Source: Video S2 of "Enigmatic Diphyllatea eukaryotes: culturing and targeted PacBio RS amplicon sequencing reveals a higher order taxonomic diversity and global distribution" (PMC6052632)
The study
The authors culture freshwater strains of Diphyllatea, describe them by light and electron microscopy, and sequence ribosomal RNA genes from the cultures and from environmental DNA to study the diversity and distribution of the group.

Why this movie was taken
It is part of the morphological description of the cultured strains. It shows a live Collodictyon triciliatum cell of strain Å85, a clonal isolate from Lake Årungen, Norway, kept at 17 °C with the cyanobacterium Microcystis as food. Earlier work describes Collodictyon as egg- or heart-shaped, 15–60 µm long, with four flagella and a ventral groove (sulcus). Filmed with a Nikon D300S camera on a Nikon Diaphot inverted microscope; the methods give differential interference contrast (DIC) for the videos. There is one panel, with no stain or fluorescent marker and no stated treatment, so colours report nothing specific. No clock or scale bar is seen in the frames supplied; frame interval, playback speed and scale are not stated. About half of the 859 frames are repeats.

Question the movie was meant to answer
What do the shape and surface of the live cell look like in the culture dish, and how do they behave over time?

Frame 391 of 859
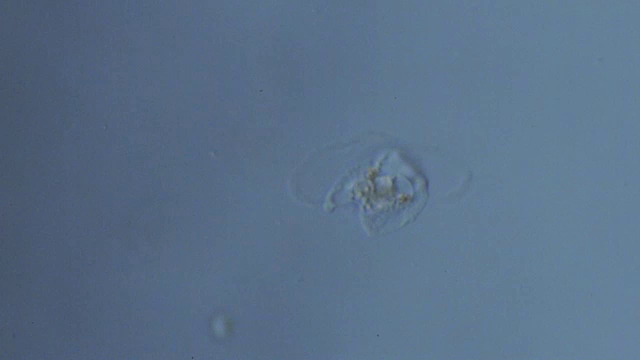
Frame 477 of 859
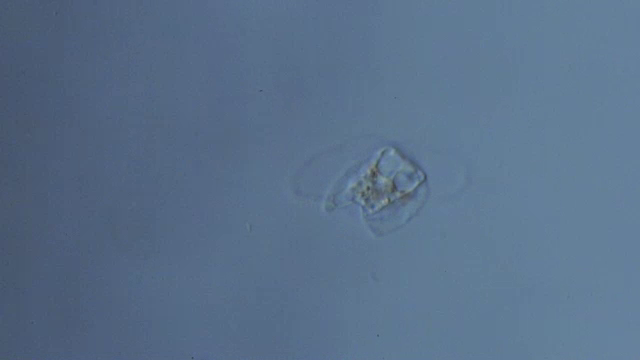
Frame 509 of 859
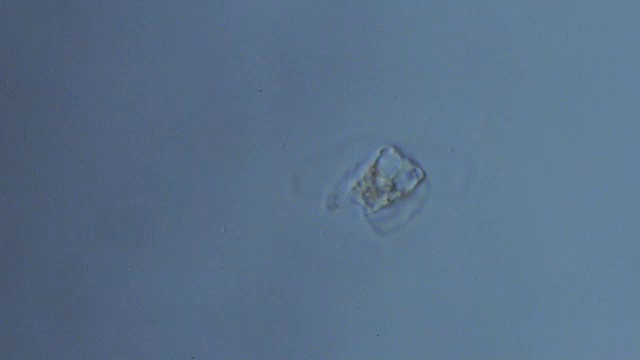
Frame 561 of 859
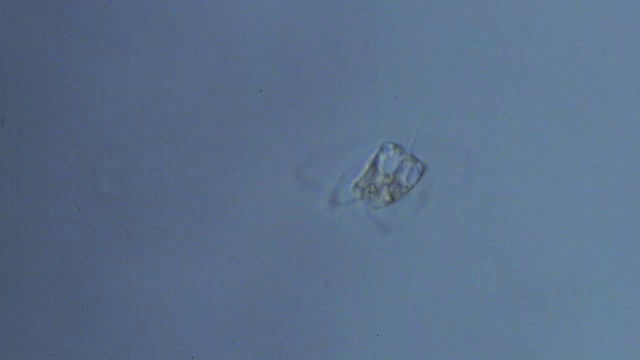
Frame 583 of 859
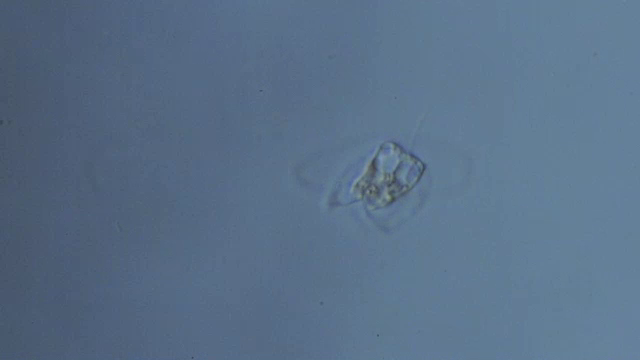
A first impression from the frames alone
A thin veil comes to span a notch that earlier looked open. Seen: with the lobe and rim sharp (391-417), the notch has no sheet across it. At 638-665, at a similar skirt level, a very thin veil runs nearly straight from rim tip to lobe tip. A faint edge there is suspected from about 583-613. Inference: the cell probably extended a membrane sheet between these views. The straight edge between two points suggests a web under tension rather than a free pseudopodial front. If the two lobes are the split rear of the groove, the veil could be a groove pseudopodium made with no prey present. The extension falls in out-of-focus frames and one recording break, so it was not watched.

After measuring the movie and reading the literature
A flagellate's thin veil appears, then shrinks
In one single-celled predator resting on its culture dish, a thin sheet of cytoplasm is seen in a gap at the side of the body where none was seen earlier, and much of it then draws back while the camera runs.

First the limits. This is one attached cell of one filmed. The outward spread of the veil was not watched: a recording break at about 545 and defocus cover it. No second attached cell, fixed-focus series or membrane marker exists in the paper's movies.

Collodictyon is a four-flagellate predator that can settle and become partly amoeboid. Here a cell sits on the dish with a skirt drawn into a curved rim and a lower lobe, with a notch between. The first reader thought that a veil came to fill the notch.

The veil is real. At 391-501 the notch shows only a small web or halo at its root; at 601-661 it holds a thin sheet with a crisp edge. Edge contrast in the middle rises from 0.5-1.8 to 3.3-4.6 on a background median of 0.3-0.5, and a wider profile agrees.

Focus is the obvious trap. It runs one way at 391-561 and back at 563-690, and frames near 481 match 585-605 best in rim and body texture; only the later ones have the sheet. Body matches are moderate (0.61-0.64, lower for earlier frames), so I keep 15% for a depth explanation. The lobe also slid sideways and may have uncovered part of the sheet, but its middle and upper part lies on formerly empty ground.

Better evidence comes later, where the reader did not look. From about 700 the edge is scalloped and it moves inward. The part near the lobe tip fades from 4.9 to 0.1 by 813-819, and the middle edge moves in by about 3 px with contrast kept. There is no break from 551 to the end, and focus at 711-741 and 785-797 matches well (body 0.90-0.96). So the withdrawal is seen, although the middle line is erratic at 677-705.

The mechanical reading fares less well. At 627-637 the lower corner is free, short of the lobe tip, and the edge runs along the lobe flank. That suits a free thin front rather than a taut web. Tension was not measured. That the notch is the split rear of the groove is untested, and so is any role in feeding.

The source paper made this movie to show a 'cytoplasmic veil and pseudopodia' by which cells cling to the dish, with stills in Fig. 1c and h. The structure is therefore reported. The nearest other paper that I opened mentions pseudopodia in the group without such detail. Swimming cells in Video S1 show no such sheet, but are not a matched control. What is left as new is small: in this one cell, part of the veil is temporary.

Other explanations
1. Focus or depth only, for the appearance. For: hand focusing, body correlation of matched frames only 0.5-0.64. Against: focus runs through the levels at 391-561 and back at 563-690, and only the second pass shows the sheet; 481 v 595-607 differ. About 15%. For the withdrawal it is about 5%, since 711-741 and 785-797 match well.
2. Uncovering as the lobe slides right (its tip goes from about x 374 to beyond 390). For: it does slide, and the lower corner of the sheet is only about 6 px from the old lobe flank. Against: the middle and upper sheet lies about 10-20 px outside that flank, on ground empty at 411-481. About 8% as the whole cause; a part is likely.
3. Halo or compression. Against: structured edge several times background over more than 200 frames. Under 3%.
4. Feeding on prey. Small specks pass below the rim at 503-527 and faint ones lie well clear of the cell at 567-597; none is seen caught in the notch in the frames viewed. Not every frame was viewed and the break hides time, so purpose cannot be told.

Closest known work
Nearest: PMC6052632 (source, opened): the same cell and veil, reported as a means of clinging. Left as new: only that in this cell the notch part of the veil is not permanent.
PMC12133344 (opened at passages): pseudopodia occur in rigifilids, diphylleids and Mantamonas, probably ancestral in CRuMs; pellicle extends from the rim of the ventral groove; no veil dynamics in those passages.
PMC11603278 (opened, word search): no match for pseudopod, veil, groove, sulcus, amoeboid.
PMC10492846 (opened at passages): Mantamonas vickermani, described without pseudopodia.
PMC6133090 (opened at passages): Collodictyon only as a branch in trees. PMC12388492 (opened at passages): only cites the classical papers. PMC7895527 (seen in search only): choanoflagellates become amoeboid when confined; a different lineage and trigger.
The original Collodictyon descriptions, such as Brugerolle 2002, were not found in the searches and not read, so older reports cannot be excluded.

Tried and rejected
Frame-to-frame difference as a splice detector was dominated by compression; replaced by before/after correlation. Whole-crop sharpness is not a clean focus gauge; replaced by texture matching. The column outline was swamped by halos and showed no clean change. Web under tension and tip-to-tip span: not supported. An unbroken out-and-back cycle: narrowed, since the break at about 545 hides part of the outward phase.

